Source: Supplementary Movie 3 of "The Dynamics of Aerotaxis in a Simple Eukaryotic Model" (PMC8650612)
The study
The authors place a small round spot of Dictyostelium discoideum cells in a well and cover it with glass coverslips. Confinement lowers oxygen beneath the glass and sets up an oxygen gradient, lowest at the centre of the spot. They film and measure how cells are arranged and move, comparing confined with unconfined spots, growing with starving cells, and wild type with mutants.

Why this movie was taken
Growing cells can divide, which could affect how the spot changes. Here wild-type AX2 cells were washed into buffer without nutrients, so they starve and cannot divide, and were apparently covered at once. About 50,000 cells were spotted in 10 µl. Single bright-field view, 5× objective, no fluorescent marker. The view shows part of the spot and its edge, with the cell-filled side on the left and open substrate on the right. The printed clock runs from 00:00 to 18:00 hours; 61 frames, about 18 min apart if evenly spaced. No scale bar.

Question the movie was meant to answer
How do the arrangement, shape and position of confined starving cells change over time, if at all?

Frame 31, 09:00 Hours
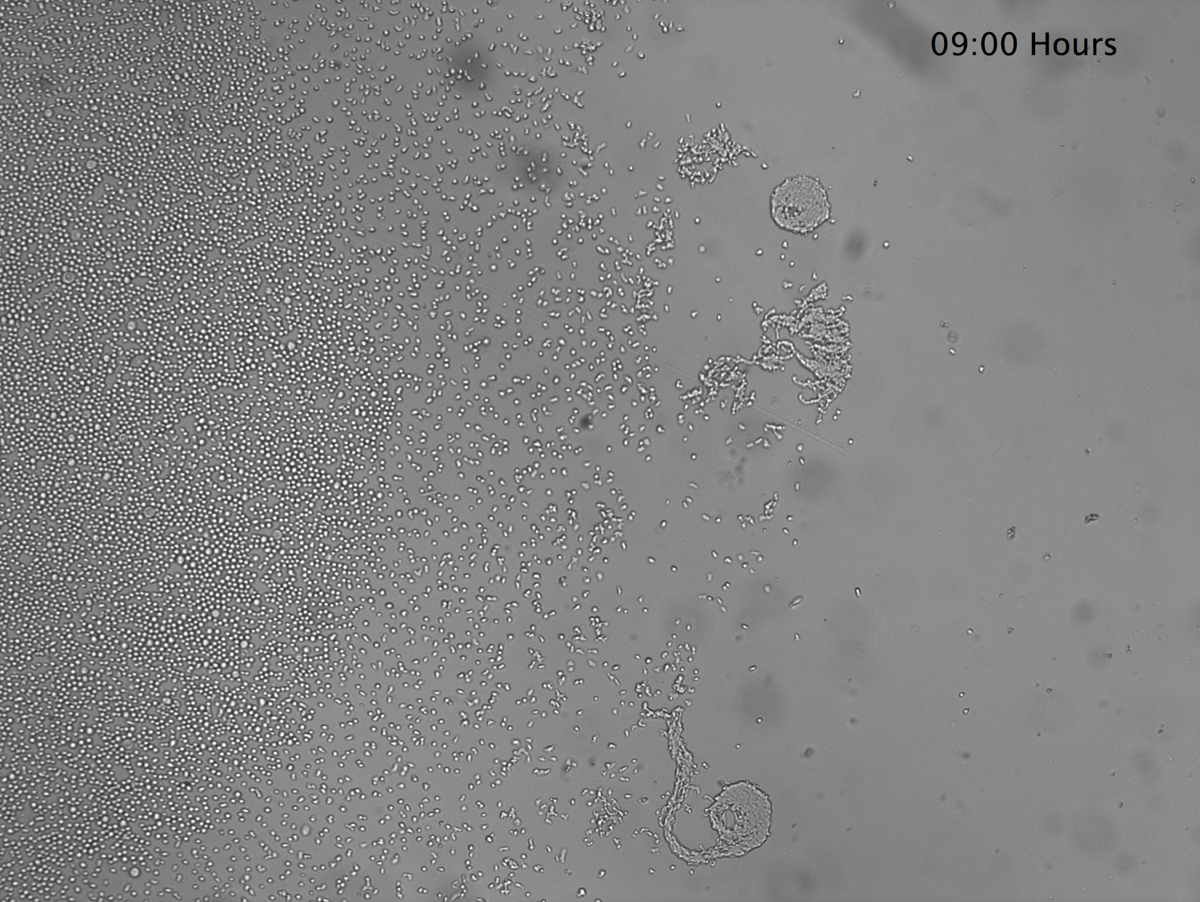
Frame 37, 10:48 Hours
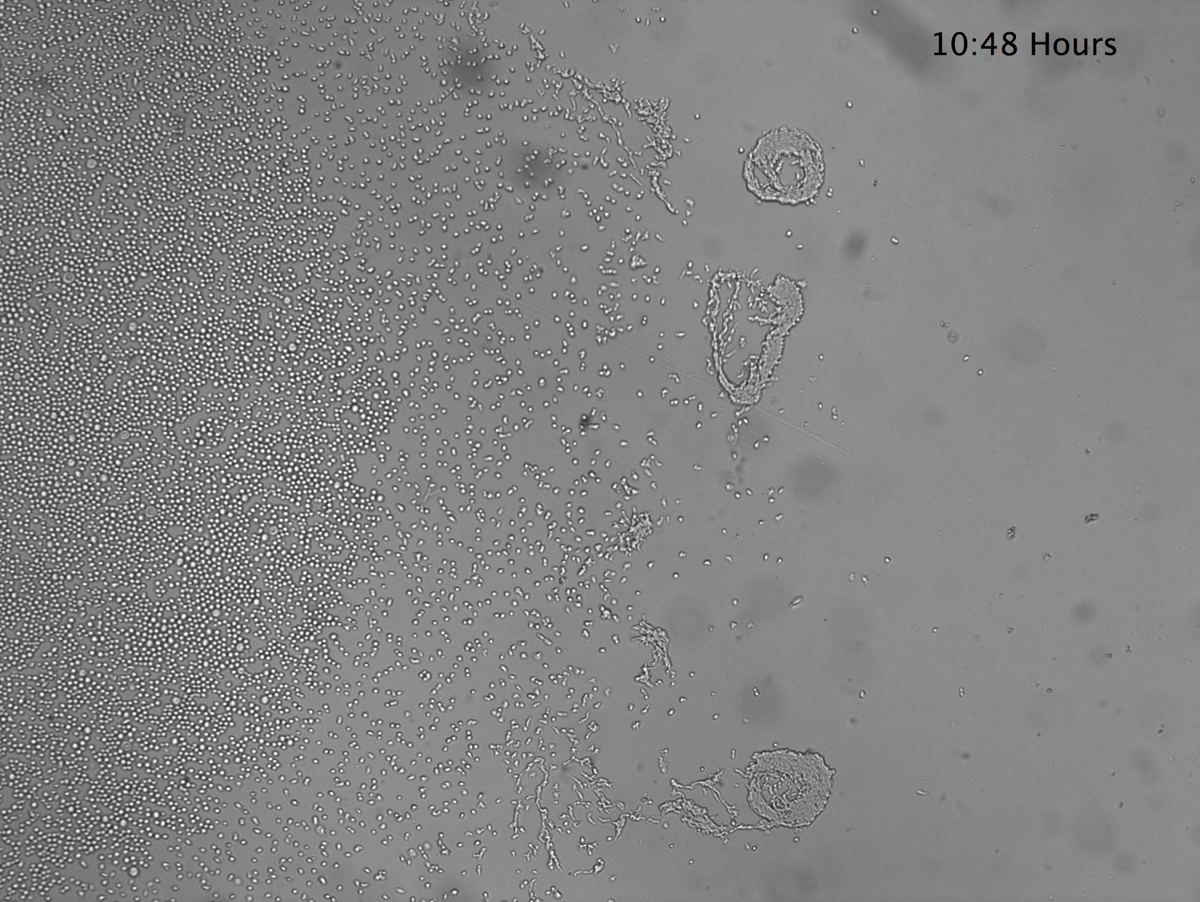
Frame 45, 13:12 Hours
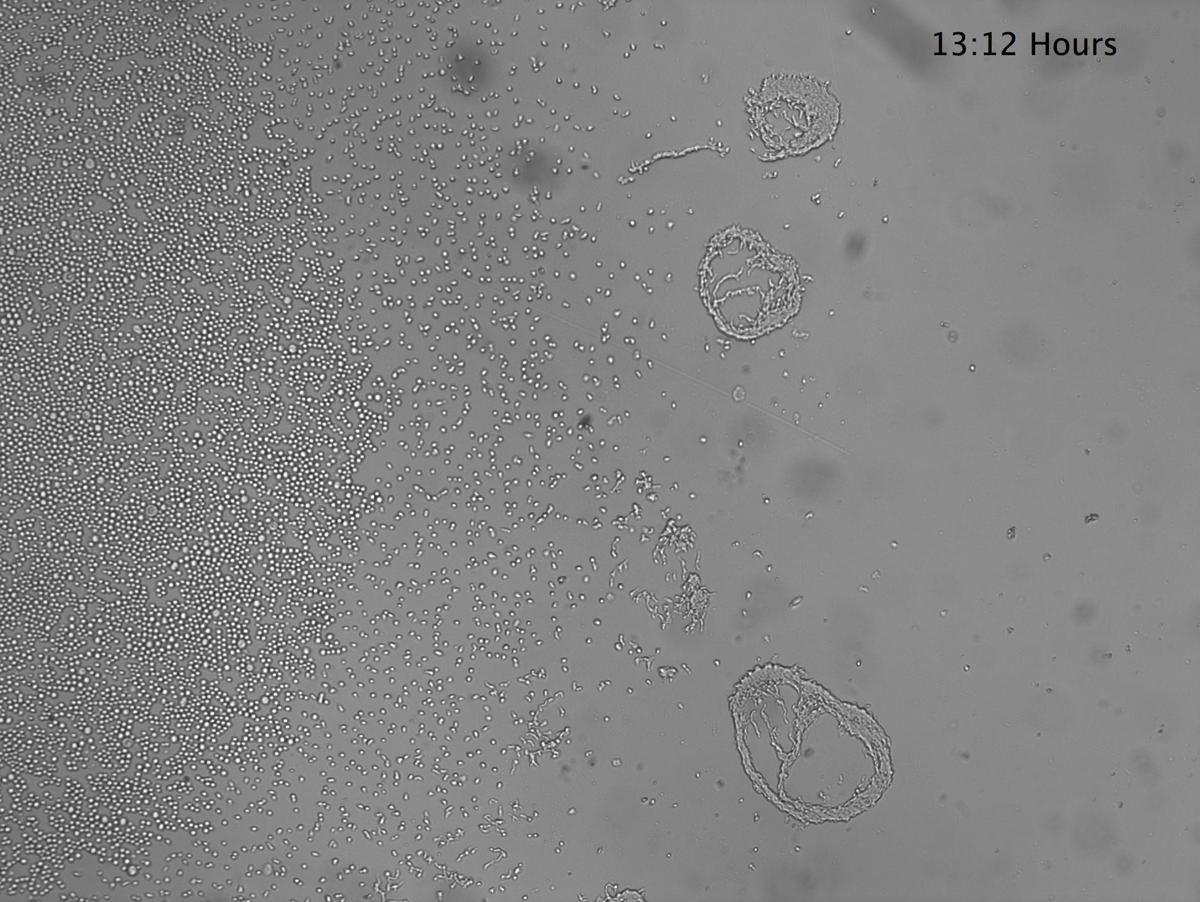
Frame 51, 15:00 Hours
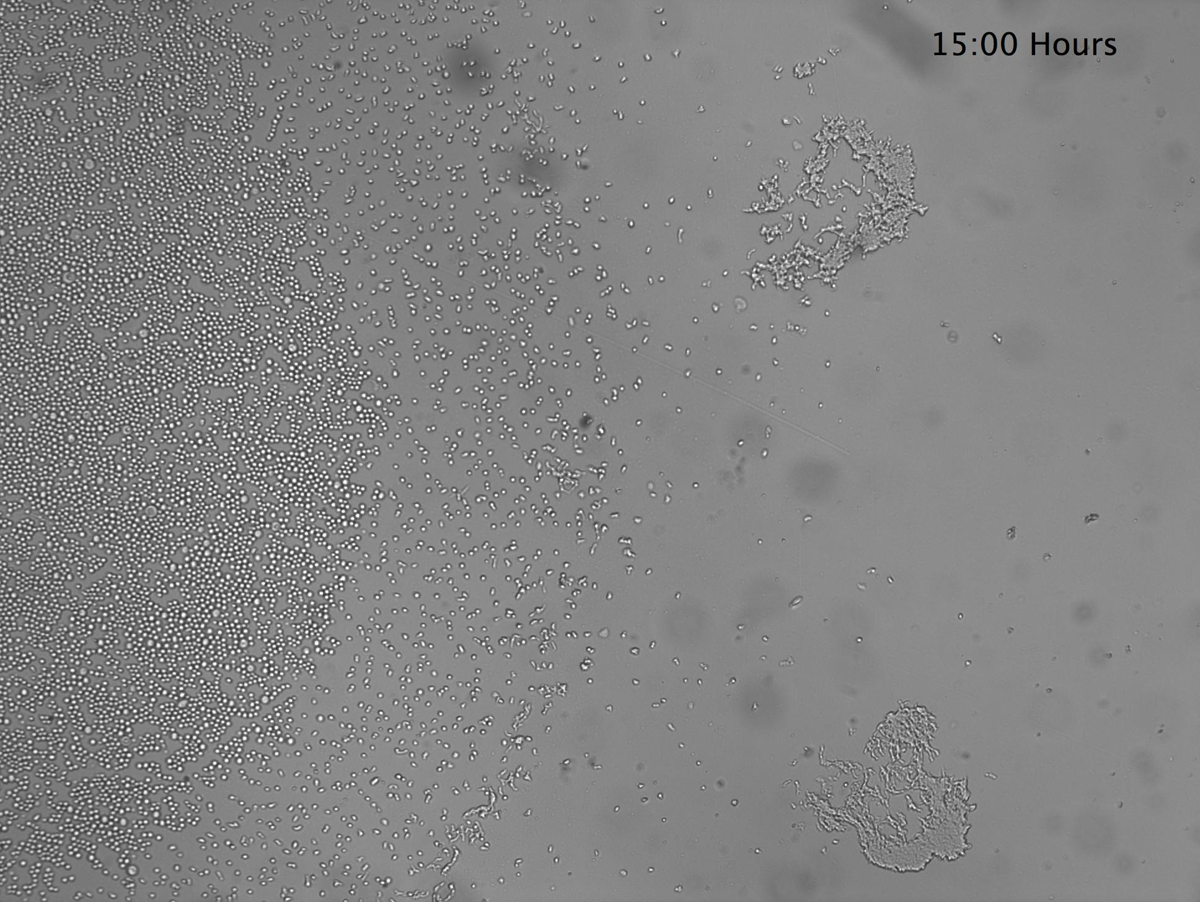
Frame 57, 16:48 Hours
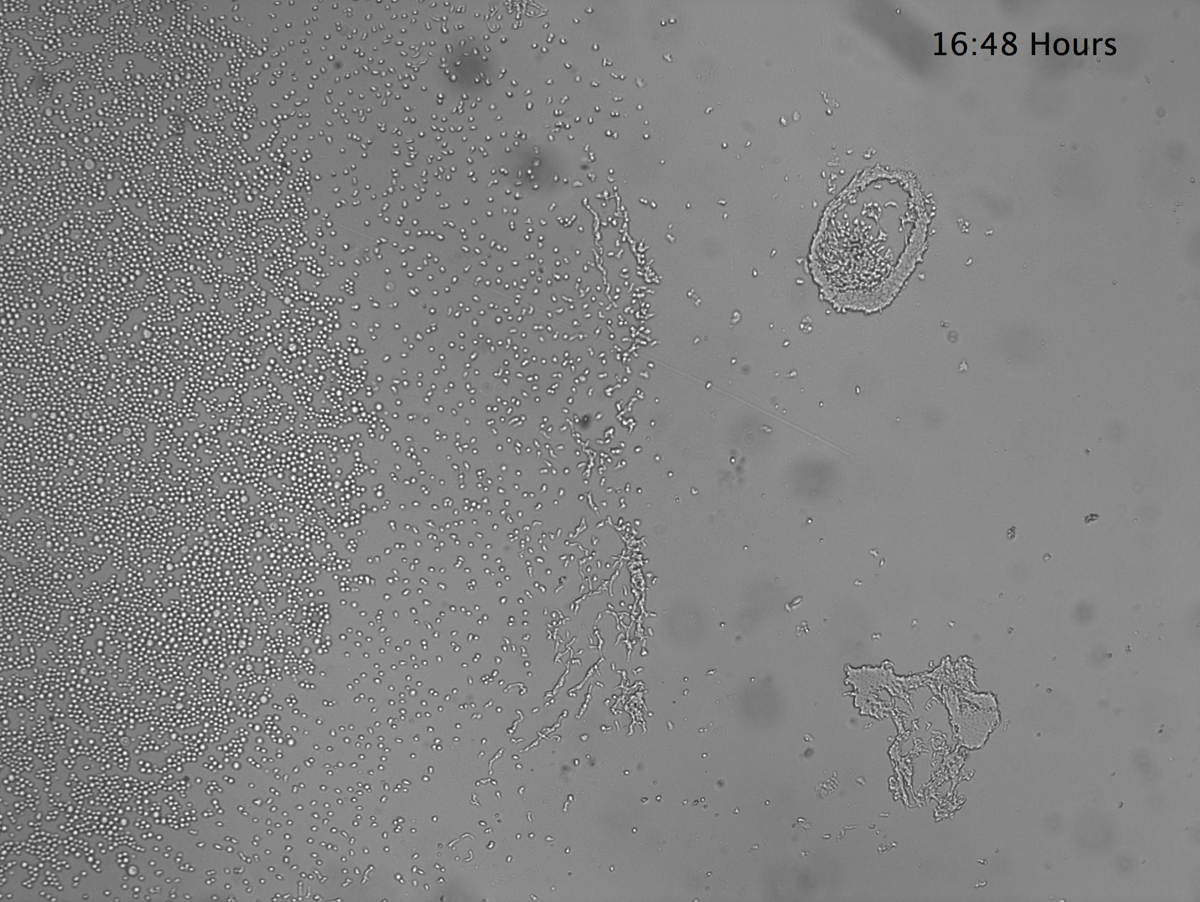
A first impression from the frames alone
Hollowing aggregates may repeat the whole spot's core-gap-ring architecture on a smaller scale. Seen: the lower aggregate enlarges from a compact group into a broad ring with a cell-poor lumen. The upper one at 15:54-16:12 shows an inner ring or group separated from an outer rim. Established: dense respiring cells can deplete oxygen under confinement. Inference: each aggregate might create its own low-oxygen centre and drive its members outward as a miniature ring, so hollowing and breakage would come from the same process as the first band. Vortex circulation, or streams closing on themselves, could give the same shape.

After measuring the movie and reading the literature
Hollow cell rings fit curling or circling groups
Clumps of starving amoebae under glass do form rings with holes, but in the two groups measured the cells in the walls line up along the ring and in one the hole opens and closes, which fits groups curling up or circling better than small copies of the oxygen-driven band, although neither oxygen nor cell paths could be measured.

The cause of the hollows cannot be tested in these files: no aggregate was imaged for oxygen, no cells were labelled, and 18-minute frames prevent tracking. What can be asked is whether the rings look like small copies of the spot.

The shapes are real. Once the first band breaks up, its pieces become thin mobile groups, and several open into rings in a steady field. The sequence differs from the one described. The lower group is a ring at frames 28, 30 and 32, a hook at 31 and 33, open at 35, nearly closed at 37-38, widest at 43-45 and largely closed at 47. Cell-covered area roughly doubles from 37 to 45 while a stream joins, so much of the enlargement is added cover. Against this, outline and lumen both widen from 43 to 45, a real outward spread. The nested upper ring appears one frame after several separate clumps.

Ring walls are aligned along the edge in 15 of 15 frames from two aggregates, 14 of them clearly beyond pasted-texture controls. The first band leans the other way in 10 of 10 frames, but weakly and without its own control. Alignment suits circulation or stretching along the rim; it does not prove rotation.

Movie 4, at one frame a minute, offers one comparable ring. Its outer wall texture shifts in one sense, at roughly 3-6 degrees per minute, while synthetic rotation was recovered and three static patches gave zero. The correlations are low, the inner wall gives no reliable shift, the apparent speed changes with lag, and the ring is partly cut by the frame. It is one ring in another preparation, so rotation in Movie 3 is inference.

Movie 4 also holds the nearest support for the proposed idea: one large aggregate keeps a flat core and sheds a rim, mainly toward the open side, as the spot-wide gradient would predict. Movies 1 and 2 show no small rings in sampled frames but end before aggregation. Unconfined stills show compact aggregates.

The authors attribute break-up to cAMP aggregation and say discontinuous gradients inhibit a new corona. Fig. 6A contains a hollow ring its caption does not mention. Mound rotation is known, and oxygen-driven repulsion at this size is published in other conditions.

Hollow rings are confirmed. Miniature aerotactic coronas are unsupported but not excluded. Curling or circling groups fit better, at about 70%. Labelled cells at one-minute intervals over an oxygen film would decide.

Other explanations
1. Each aggregate makes its own low-oxygen centre and drives cells out as a mini corona (about 12% as main cause). For: cells are confined and respire; the lower ring and its lumen both widen at 43-45; oxygen-driven repulsion at 50-150 µm is published; in Movie 4, 1 large aggregate keeps a flat core and sheds a rim. Against: walls aligned along the edge in 15 of 15 frames; the lumen closes again; the upper case forms from several clumps; that Movie 4 rim leaves mainly toward the open side; no persistent round-cell core seen. Rough inference: at similar density and gap, the self-made oxygen drop scales with radius squared, so a 0.18 mm group against a ~1.7 mm spot gives about 1%, a few per cent if denser. Untested: oxygen.

2. Streams closing without sustained rotation (about 25%, included in the 70% above; already offered in the lead). For: hooks at 31, 33, 46. Against: the Movie 4 texture shift. Movie 3 cannot separate this from circulation.

3. Coalescence of clumps traps a hole (about 8% overall; likely for the upper ring at 53-54).

4. Movement of the whole group in the spot-wide gradient stretches or tears it (about 7% for the holes). For: outward drift and break-up. Against: repeated closing.

5. Optical or compression artefact (under 1%): sharp, moving, present in two movies.

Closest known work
Nearest: PMC9623536 (opened, passages). Mound cells rotate about the centre for about 4-6 h, and a 2D contact-following model reproduces it. Same: rotation of aggregated Dictyostelium. Differs: mound rather than flat hollow rings under glass. Left as new: only the flat, hollow, opening-and-closing form under confinement; rotation is not new.

PMC9925768 (opened, passages): adhesion against oxygen-depletion repulsion sets aggregates of tens to hundreds of µm. Same: oxygen acting at aggregate scale. Differs: growing cells under an open liquid film, compact domains; no rings in passages read.

PMC8378850 (opened, passages): same confined ring; in buffer it disintegrates at about 4 h and aggregates form near 10 h.

PMC8924511 (opened, text): commentary comparing this movie with their M6; the ring stops at the colony edge and cells aggregate; no lumen discussed.

PMC7213982 (opened, passages): contact following gives polar travelling bands in a non-chemotactic mutant.

Seven searches. Classic papers on 2D Dictyostelium vortices are recalled from memory, not found here and untested; they probably reduce the novelty further.

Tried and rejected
First segmentation merged aggregates with streams; replaced. First alignment score could be edge-biased (its frame 36 gave -0.09); redone with pasted-texture nulls, but no null was run for the corona. First Movie 4 kymograph was weak: 2 deg at lag 1 and zero at radius 4 px; redone with bootstrap, synthetic rotation and static patches, where 6-8 px remained unreliable. An automatic ray scan for core-gap-arc in Movie 4 and a texture-based lumen measure both missed what is visible and are not used. A brightness-based lumen measure for the Movie 4 ring gave 42-212 px with no trend matching the visible opening near frames 168-171; only outer area is used. Movie 3 tracking was not attempted because cells move too far in 18 min. My first draft gave overlapping probabilities and too firm a claim for milling; both are corrected here.

